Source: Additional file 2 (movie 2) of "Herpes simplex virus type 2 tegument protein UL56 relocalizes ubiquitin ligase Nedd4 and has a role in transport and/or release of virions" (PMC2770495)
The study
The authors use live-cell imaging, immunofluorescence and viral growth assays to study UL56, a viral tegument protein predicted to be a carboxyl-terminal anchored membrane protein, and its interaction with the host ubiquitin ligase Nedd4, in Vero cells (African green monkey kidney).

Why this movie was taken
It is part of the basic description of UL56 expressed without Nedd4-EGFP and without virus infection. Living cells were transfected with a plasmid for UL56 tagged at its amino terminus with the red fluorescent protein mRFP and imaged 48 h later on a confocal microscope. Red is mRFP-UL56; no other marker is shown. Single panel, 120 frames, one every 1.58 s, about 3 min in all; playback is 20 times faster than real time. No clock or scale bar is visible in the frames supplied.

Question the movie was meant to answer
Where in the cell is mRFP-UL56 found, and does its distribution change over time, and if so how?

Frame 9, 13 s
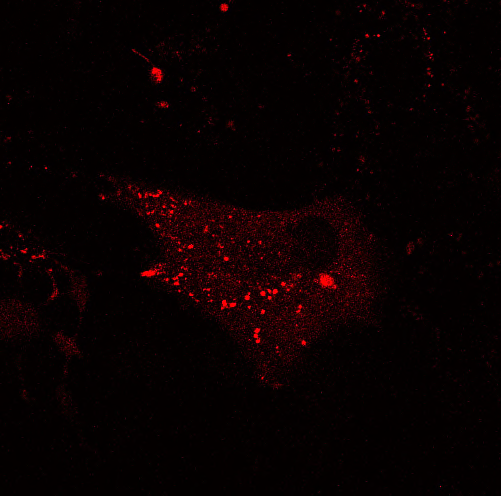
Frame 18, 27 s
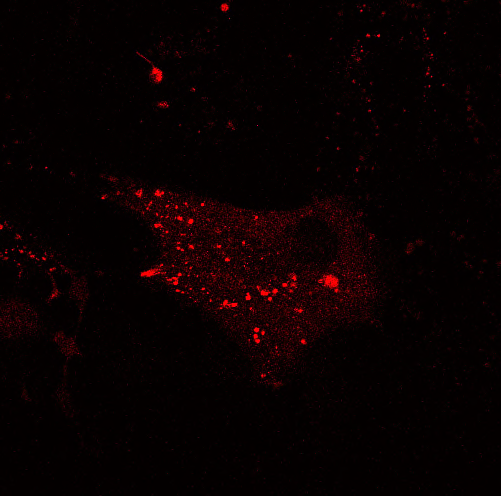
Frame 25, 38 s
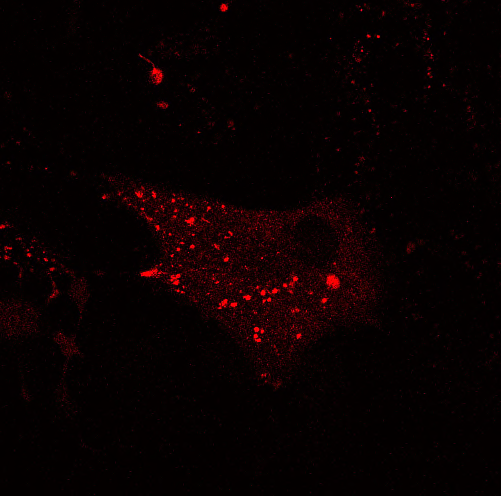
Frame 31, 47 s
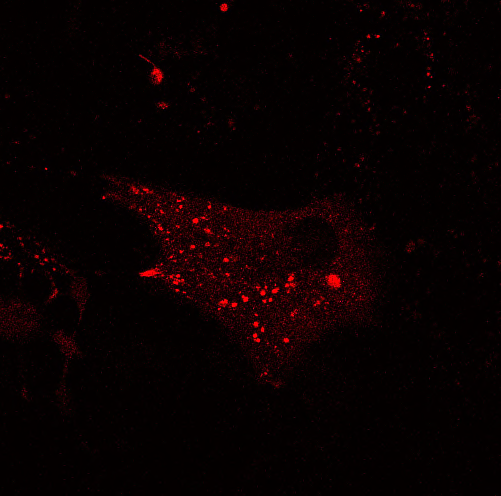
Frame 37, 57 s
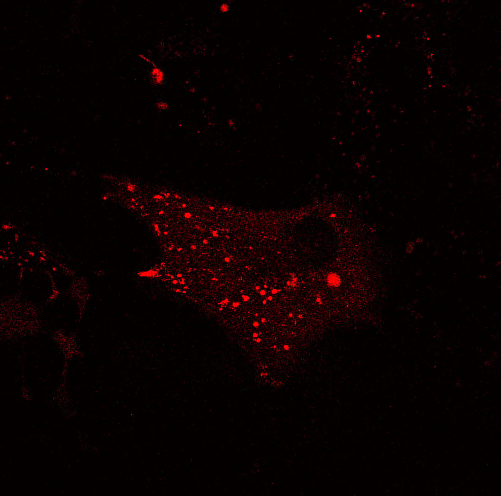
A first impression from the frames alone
Several carriers make return trips and stop near where they started. Seen: one carrier runs from the row to the trio by 22 s, waits, and undoes most of the trip by 62 s. One at the nuclear margin runs from near its first visible position, pauses, and is back close to it by about 85-90 s. One leaves the row, docks at the juxtanuclear body at about 125 s, and stops by the row again by 147 s. The notes treat these separately as motor switching. Together they may suggest that carriers have preferred home sites. Inference: an elastic or membrane tether to a parked organelle, or docking sites on one track, would give returns to origin more often than random motor reversals. This could explain why the global distribution does not change despite continual transport.

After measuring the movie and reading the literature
Vesicles double back, no more than chance
Three small packets carrying a herpes protein really do travel out and come back in one cell, but among about 91 departures counted in that cell, returns were no commoner than random changes of direction would give.

What cannot be tested comes first: the movie shows one cell in one colour, so motors, tracks and tethers are untested. The count that could be made, how often carriers return, came out at chance.

UL56, tagged red and expressed alone, rides on vesicles placed by the authors mainly at the trans-Golgi network. The first reader saw three go out and come back, and suggested home sites or tethers.

The trips are real, 3 of 3. The recording is steady. One carrier travels about 22 px (near 6 um) from the row to the lower trio, waits, and undoes about 18 px by 62 s. One runs along the nuclear margin, pauses, and by 87 s is back where it appeared. One leaves the row's end, touches the large juxtanuclear body, and is back within 3-5 px by 145 s.

'Home' is weaker. The second carrier came into view already moving and later went on outward. The third had brightened at its place about 11 frames before leaving, and at frame 105 set off for the body again. The first stopped short, wandered, and settled near its first position after contact with another punctum, so its identity there is probable only.

Across this cell, returns among 91 departures were 4, 9 and 19 within 4, 5 and 6 px. Random direction flips gave about 8, 13 and 19 per cent, matching or exceeding the observed 4, 10 and 21 except at the loosest setting, where the small excess is not significant. Outward and return lengths were uncorrelated in 14 reversals. The test would usually detect a quarter of carriers homing at 4-5 px, but not a tenth. Broken tracks and about 30 s of follow-up also hide returns, so rare homing stays possible.

The other mRFP-UL56 movie does not confirm it: its three strict returns lie in crowds where identity fails, and its rates are not significantly above chance. The Nedd4 movie has no puncta.

The source paper already reports two-way motion, pauses and direction changes, and Fig. 1C' shows two-way motion. Opposing motors alone give runs, pauses and reversals in vitro. Parking by ER proteins is known for endosomes and trans-Golgi vesicles but is not shown here. Balanced two-way traffic would also keep the overall distribution unchanged; that is inference. The finding is best read as ordinary vesicle traffic.

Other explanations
(a) Elastic or membrane tether, about 3%: no thread is seen; carriers hold for many frames at the far end in cases 1 and 2 and leave home again in cases 2 and 3. A dim tether is untested. (b) Home or docking sites for a minority of carriers, about 8%: favoured by the end of case 1 and the second trip of case 3; weakened because row puncta lie a median 7.5 px apart, so any stop in the row is near some site. Homing by about a tenth of carriers would usually be missed. (c) Identity swap or focus change creating false returns, about 4%: cases 1 (to frame 76) and 3 are followable frame by frame; case 2 appears suddenly and dims. (d) Stage drift: rejected, under 1 px in the main cell.

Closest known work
Nearest: PMC2770495 (source, opened): same cargo, same pauses and changes of direction; left over is only a return count, which is at chance. PMC10662051 (opened, abstract and introduction): purified dynein and kinesin on vesicles give runs, pauses and reversals without regulators; in vitro, no return-to-origin measure in the part read. PMC12937800 (opened, passages): runs and motor-engaged pauses with small back-and-forth motion in local traps; smaller scale, other cargo. PMC8316374 (opened, passages): SNX19 tethers endolysosomes to the ER and restricts motility; UL56 did not overlap rab7 or CD63. PMC4930482 (opened, passages): RNF26 holds endosomes and trans-Golgi vesicles in a perinuclear cloud; parking, not return trips. PMC11406995 (opened by word search, no match): Rab6 route in HSV-1 egress. PMC2922189 (abstract only, not opened).

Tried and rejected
Pause-to-pause permutation: 3 returns in 35 against 5.5 expected, but it misses slow trips such as case 1; at stricter detection reversal legs gave rho -0.8 (n 9), against matched lengths, and for legs of 8 px or more rho 0.31 (n 6, p 0.54), in favour but not significant. Strict return rule: 2/88 in the main cell, below the null mean; 3/50 in S3, above the null mean (p 0.27; 0.095 for random rotation). Rates below the null were not read as avoidance, because broken tracks lose returns. The detector recovers case 3 at 4 px, case 1 only at 6 px, and never case 2. My earlier power control added homing to the observed tracks, which raises the rate by construction; it is replaced by a check. First re-follow of case 2 and of case 3 jumped to wrong spots; redone or viewed by eye.

